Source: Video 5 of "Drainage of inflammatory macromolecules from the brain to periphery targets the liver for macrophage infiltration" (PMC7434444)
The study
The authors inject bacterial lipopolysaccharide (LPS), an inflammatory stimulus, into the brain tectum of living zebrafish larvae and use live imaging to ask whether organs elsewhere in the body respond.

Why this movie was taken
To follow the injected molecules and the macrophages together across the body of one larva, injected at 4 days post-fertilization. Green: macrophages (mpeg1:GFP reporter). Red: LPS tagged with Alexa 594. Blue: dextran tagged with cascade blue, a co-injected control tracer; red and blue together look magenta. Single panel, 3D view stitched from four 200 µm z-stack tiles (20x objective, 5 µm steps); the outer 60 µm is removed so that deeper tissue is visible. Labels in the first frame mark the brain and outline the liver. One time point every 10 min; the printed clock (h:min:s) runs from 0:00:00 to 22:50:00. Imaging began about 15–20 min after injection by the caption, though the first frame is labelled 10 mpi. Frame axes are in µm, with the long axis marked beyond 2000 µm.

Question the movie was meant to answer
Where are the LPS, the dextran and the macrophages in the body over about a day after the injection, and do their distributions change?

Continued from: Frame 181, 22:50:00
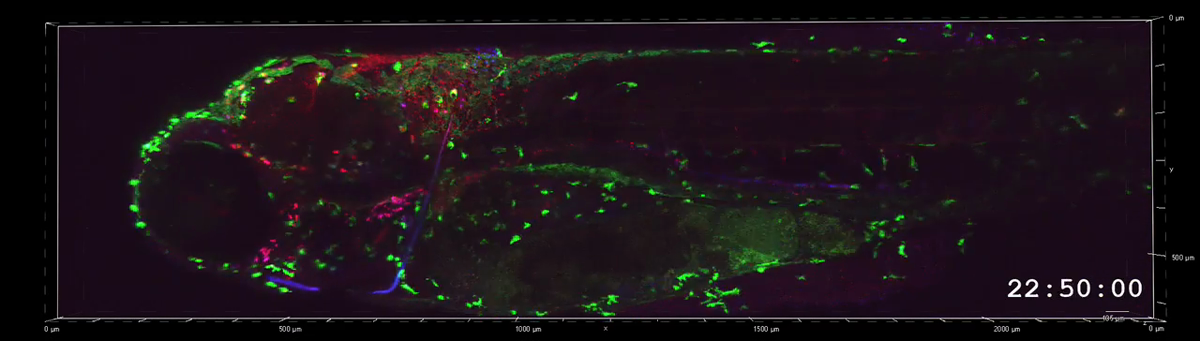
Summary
Fluid and blood flow connect the larva's brain to its peripheral organs, while macrophages survey tissues and can engulf foreign material. At 0:00:00, LPS and dextran fill the hindbrain, mark a line in the spinal cord that is probably its central canal, and already outline trunk vessels, so both have entered the circulation. The aorta then loses dextran quickly, about 70% by 2:50, while probable fin-fold tissue holds it longer, as expected of a tracer that leaks into interstitial fluid. Aortic LPS lasts to about 6:00 and falls by 9:30. By 1:30:00 the hindbrain has lost much of its diffuse tracer, leaving granular LPS, and LPS-rich spots stud the posterior cardinal vein. Venous scavenger endothelium, macrophages or both probably retain it.

Macrophages gather briefly at the liver's border from 2:00 to 2:50. After about 4:50 they build up in sequence: behind the hindbrain and along the liver's upper border by 5:00–7:00, in and behind the liver by 9:00–13:00, and in the fin folds by 12:00–16:00, while they thin out between aorta and vein. All these gatherings later shrink, although scattered cells remain over the gut to 22:50. By 15:30 the spotted venous LPS is mostly gone, but hindbrain granules and tracer patches in the jaw and below the ear last to the end.

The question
The movie answers this partly. It clearly shows tracer leaving the brain: both molecules outline trunk vessels at 0:00:00, and LPS collects at the cardinal vein by 1:30:00. Aortic dextran is greatly reduced at 6:29:59 and aortic LPS at 9:29:59, and LPS remains mainly in the hindbrain and a few peripheral sites at 15:30:00 and 22:50:00.

Macrophage distribution also changes. The liver and front-gut region holds about twice as many cells at 9:30–13:00 as at 4:00, but most of the gain lies behind the outlined liver, and within that outline numbers return to early levels by about 16:00. Drift and changing depth limit counting, and the liver is outlined only at the start. One larva, without an LPS-free control, cannot show that LPS caused recruitment or that macrophages carried it there.

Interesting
First, the cardinal vein loses about 80% of its peak LPS by 15:30, while more than half of its 2:00–3:00 dextran-channel signal is replaced by a smoother line that persists. Venous cells may process LPS faster than dextran. The hindbrain's steady LPS argues against bleaching, and the line declines continuously from the early dextran signal, but autofluorescence or a depth shift remains possible, so confidence is low to moderate. Endothelial and lysosomal reporters, uninjected larvae and stabilin mutants would test this.

Second, both tracers persist as compact patches in the jaw and below the ear, where few macrophages overlap them. Their persistence is fairly certain, but the holding cells are unknown. Facial and brain lymphatic endothelial cells are good candidates: a companion recording marks both as sites to follow after brain LPS, and the brain cells take up 10 kDa dextran in other work [PMC5457137]. Lineage reporters at higher resolution could identify them.

Third, macrophages in the liver and gut region become compact by 8:00–9:30, whereas fin-fold cells stay branched. Tissue confinement or activation could explain this. Confidence is moderate for the shape difference and low for its cause. Faster imaging with a tnfa reporter, comparing LPS with dextran-only injection, would separate these possibilities.

